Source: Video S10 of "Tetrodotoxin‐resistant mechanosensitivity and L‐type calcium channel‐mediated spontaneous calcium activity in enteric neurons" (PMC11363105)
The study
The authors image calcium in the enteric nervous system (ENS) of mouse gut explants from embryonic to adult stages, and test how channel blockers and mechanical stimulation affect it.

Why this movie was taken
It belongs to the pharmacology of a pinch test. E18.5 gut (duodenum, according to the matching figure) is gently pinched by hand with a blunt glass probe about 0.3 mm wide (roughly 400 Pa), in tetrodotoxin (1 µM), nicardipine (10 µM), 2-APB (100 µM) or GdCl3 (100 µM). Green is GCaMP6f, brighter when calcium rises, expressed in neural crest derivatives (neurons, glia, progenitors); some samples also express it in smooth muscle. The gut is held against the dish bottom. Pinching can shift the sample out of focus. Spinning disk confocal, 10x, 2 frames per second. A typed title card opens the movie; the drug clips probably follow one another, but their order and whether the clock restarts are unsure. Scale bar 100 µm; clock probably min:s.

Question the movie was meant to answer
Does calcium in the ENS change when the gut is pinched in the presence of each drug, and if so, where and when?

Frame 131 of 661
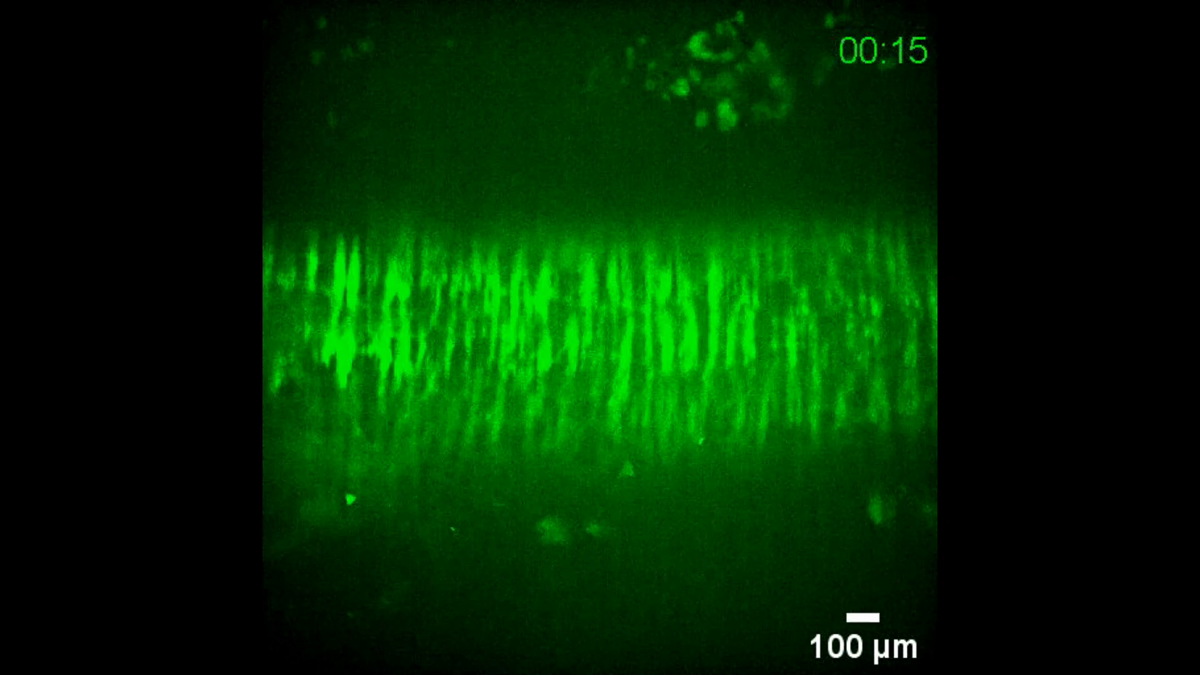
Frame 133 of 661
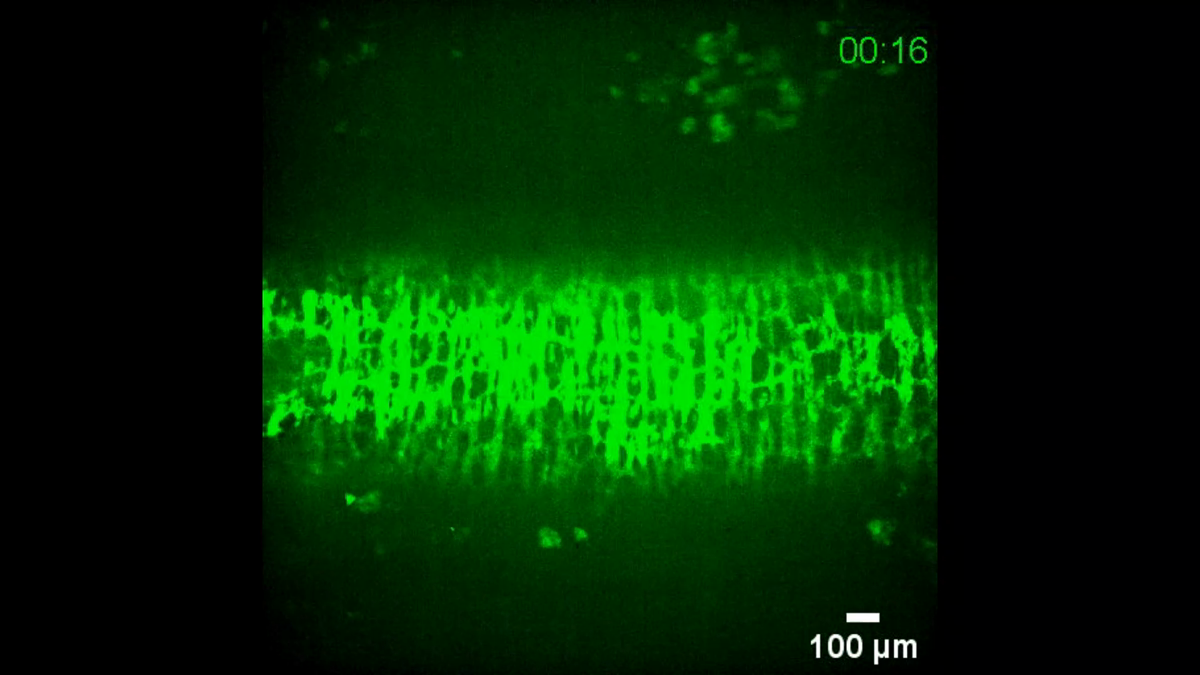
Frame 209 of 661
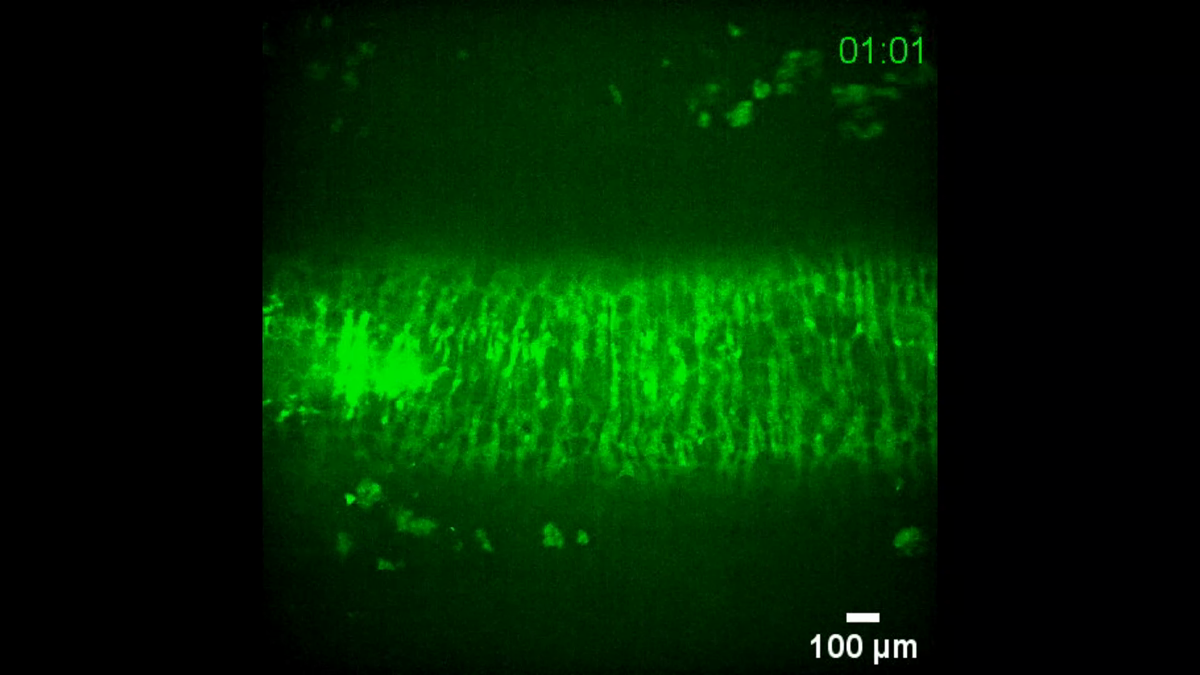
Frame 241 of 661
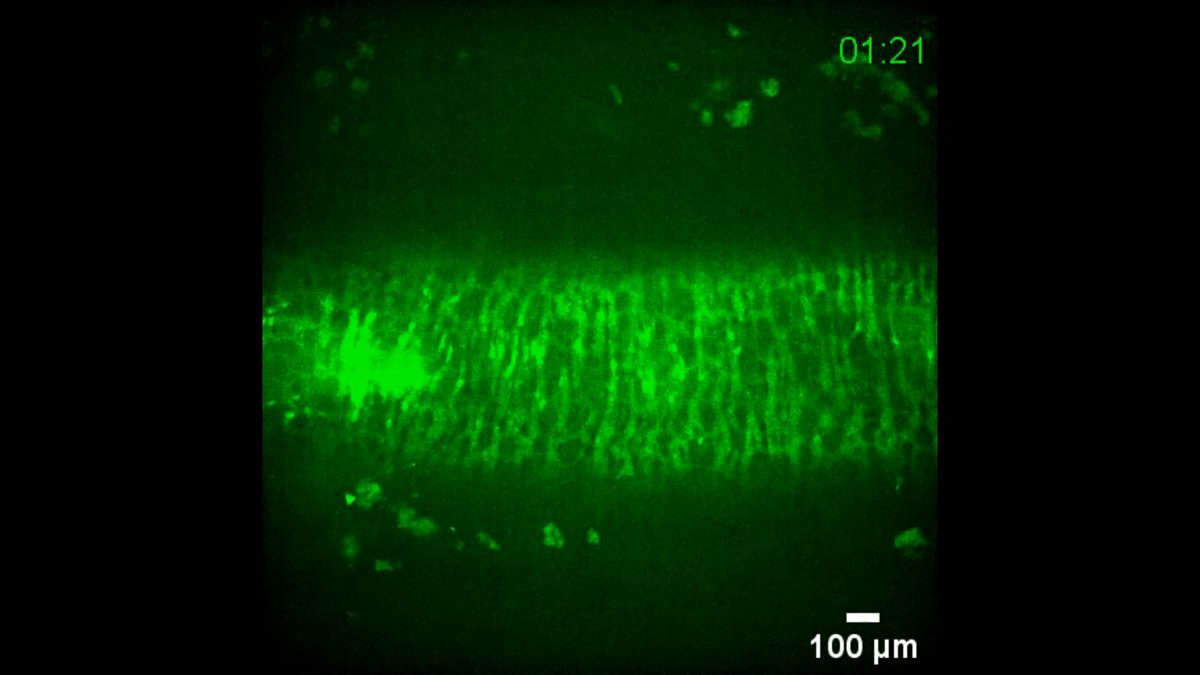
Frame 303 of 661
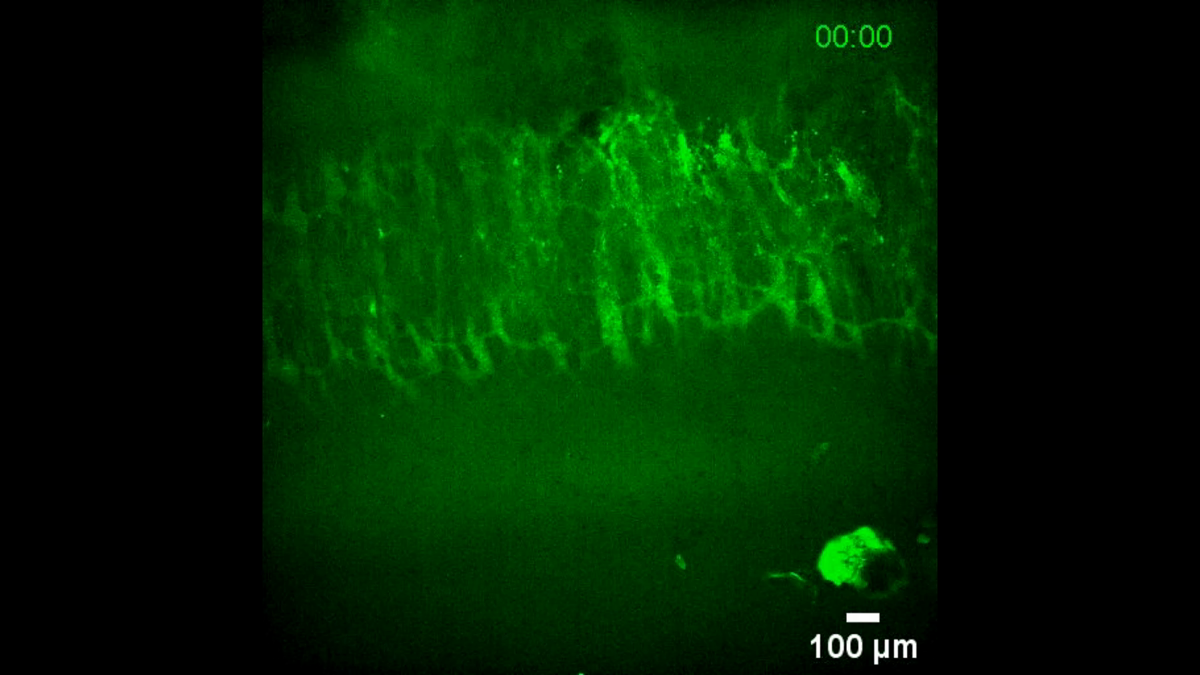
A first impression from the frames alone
The response runs far along the gut but stops partway round it, cutting across circumferential ganglia. Seen: in 2-APB (frames 487-489) and nicardipine (332-349) the active zone is a lengthwise band about a millimetre or more long that occupies only part of the gut width, and circumferential strands are bright in one part and near rest in the rest. In tetrodotoxin a narrow strip along one border stays low even at 00:21. Inference: if calcium spread mainly along the strands, the circumferential direction should be favoured; the opposite pattern suggests that lengthwise wall strain, longitudinal muscle or lengthwise fibres set the territory. A pinch placed on one flank, or curvature of the tube, could also produce it.

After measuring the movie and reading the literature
Pinch response patch shape varies between guts
After a pinch, calcium rises in only part of the visible nerve network in some fetal guts, but a patch reliably measured as a lasting lengthwise band appears in only one of four drug clips, and what sets its shape was not tested.

The claim was that a pinch response runs far along the fetal gut but stops partway round it, in tetrodotoxin, nicardipine and 2-APB. It needs three tests: is the quiet side in focus, is the patch longer than the viewing window alone would make it, and does its shape follow strain or pinch site? The first two were run. The third could not be: strain was not mapped and the pinch was hand held, so mechanism is untested.

The 2-APB gut passes both tests. Calcium rises over about half of the visible width, while the other half keeps its texture (11.7 before, 11.4-11.7 after) and does not brighten. Circumferential strands are therefore truly bright in one part and at rest in another. The patch is longer than the window predicts, 3.85-5.6 against 3.16, from f489 on.

The other clips do not make a rule. In nicardipine a fan sits on the lower border; it exceeds the window's proportions at first (2.9-3.75 against 2.56) but not after f341. Glow beyond the border suggests that the response continues out of view, so "stops" is partly a limit of the focal plane. In tetrodotoxin the quiet strip loses texture after a 32-39 px shift and cannot be called quiet; the ratio there is high (3.7-5.2 against 3.12) but spoiled by saturation and rolling. GdCl3, left out by the first reader, shows the opposite: full visible width and limited length, 2.3-2.8 against 3.12. The control pinch, S8, is also less lengthwise than its window, and enlarges both along and across. So a reliable, lasting lengthwise band is 1 of 4 drug clips and 0 of 1 measurable control.

The simplest reading is that pinch position and rolling choose the territory, and a long narrow view exaggerates its length (65%, inferred). Against it stand the 2-APB band, its two separate starts, and the lack of glow below its border. Lengthwise strain remains open for that gut. The premise that network spread should favour strands is also weak, since longitudinal fibres join the ganglia.

The paper reports the rise but, in the text read, not its outline; Figure 4 gives only traces for three drugs, and the authors state that strain was uncontrolled. The distance in millimetres is unsafe because scale bars disagree. One sharply bounded patch in one gut is a modest lead.

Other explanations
1. Lengthwise wall strain or bending sets the territory: 20% as a general rule, about 35% for the 2-APB clip alone. For: band follows the lower flank with separated starts; early nicardipine and (unreliable) TTX ratios above null. Against: Gd and S8 below null. Needed test, strain map during the pinch, not run: pinch frames are blurred and calcium changes the texture.
2. Preferential spread along lengthwise interganglionic fibres: about 10%. For: the fetal grid has circumferential ganglia joined by longitudinal fibres, so the first reader's premise that network spread should favour strands is weak. Against: S8 centroid moves across (y 104 to 131) as well as along, Gd fills the width. Sampling of about 1 s in decoded frames cannot time spread.
3. Quiet zones out of focus: rejected for 2-APB and nicardipine (texture unchanged or higher), accepted for the TTX top strip.
4. Regional responsiveness (mesenteric vs antimesenteric): under 5%, untestable here.
5. Drug-specific shape: untestable, one gut per drug. These rivals can overlap.

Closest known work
Nearest: PMC11363105 (source, opened): same movies and the calcium rise; it does not describe territory. What is left: the patch outline in one 2-APB gut.
PMC8222382 (opened, passages): grid of circumferential ganglia and longitudinal fibres; anatomy, no pinch map.
PMC8206791 (opened, passages): circular contractions induce longitudinal strain on the fetal mouse plexus; same mechanical idea, contraction not pinch.
PMC4602087 (opened, passages): review; neurons respond directly to compression under synaptic blockade, and different populations to circumferential and longitudinal stretch; not fetal territory.
PMC3388088, PMC4569744, PMC9991307 (abstracts only): deformation or distension activates enteric neurons.

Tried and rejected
Unaligned difference images: dominated by gut shift. Automatic gut borders crashed after TTX, replaced by hand-set borders. Late-baseline ratio in nicardipine gave a false 86-87% active from background change, replaced by local contrast with an early baseline. The same ratio flagged most of S9, so S9 is by eye only. TTX ratio reported but not relied on. Strand period (30-44 px) could not settle the scale bar. Seven literature searches found no paper on pinch-territory shape in fetal plexus; this is a limited search.

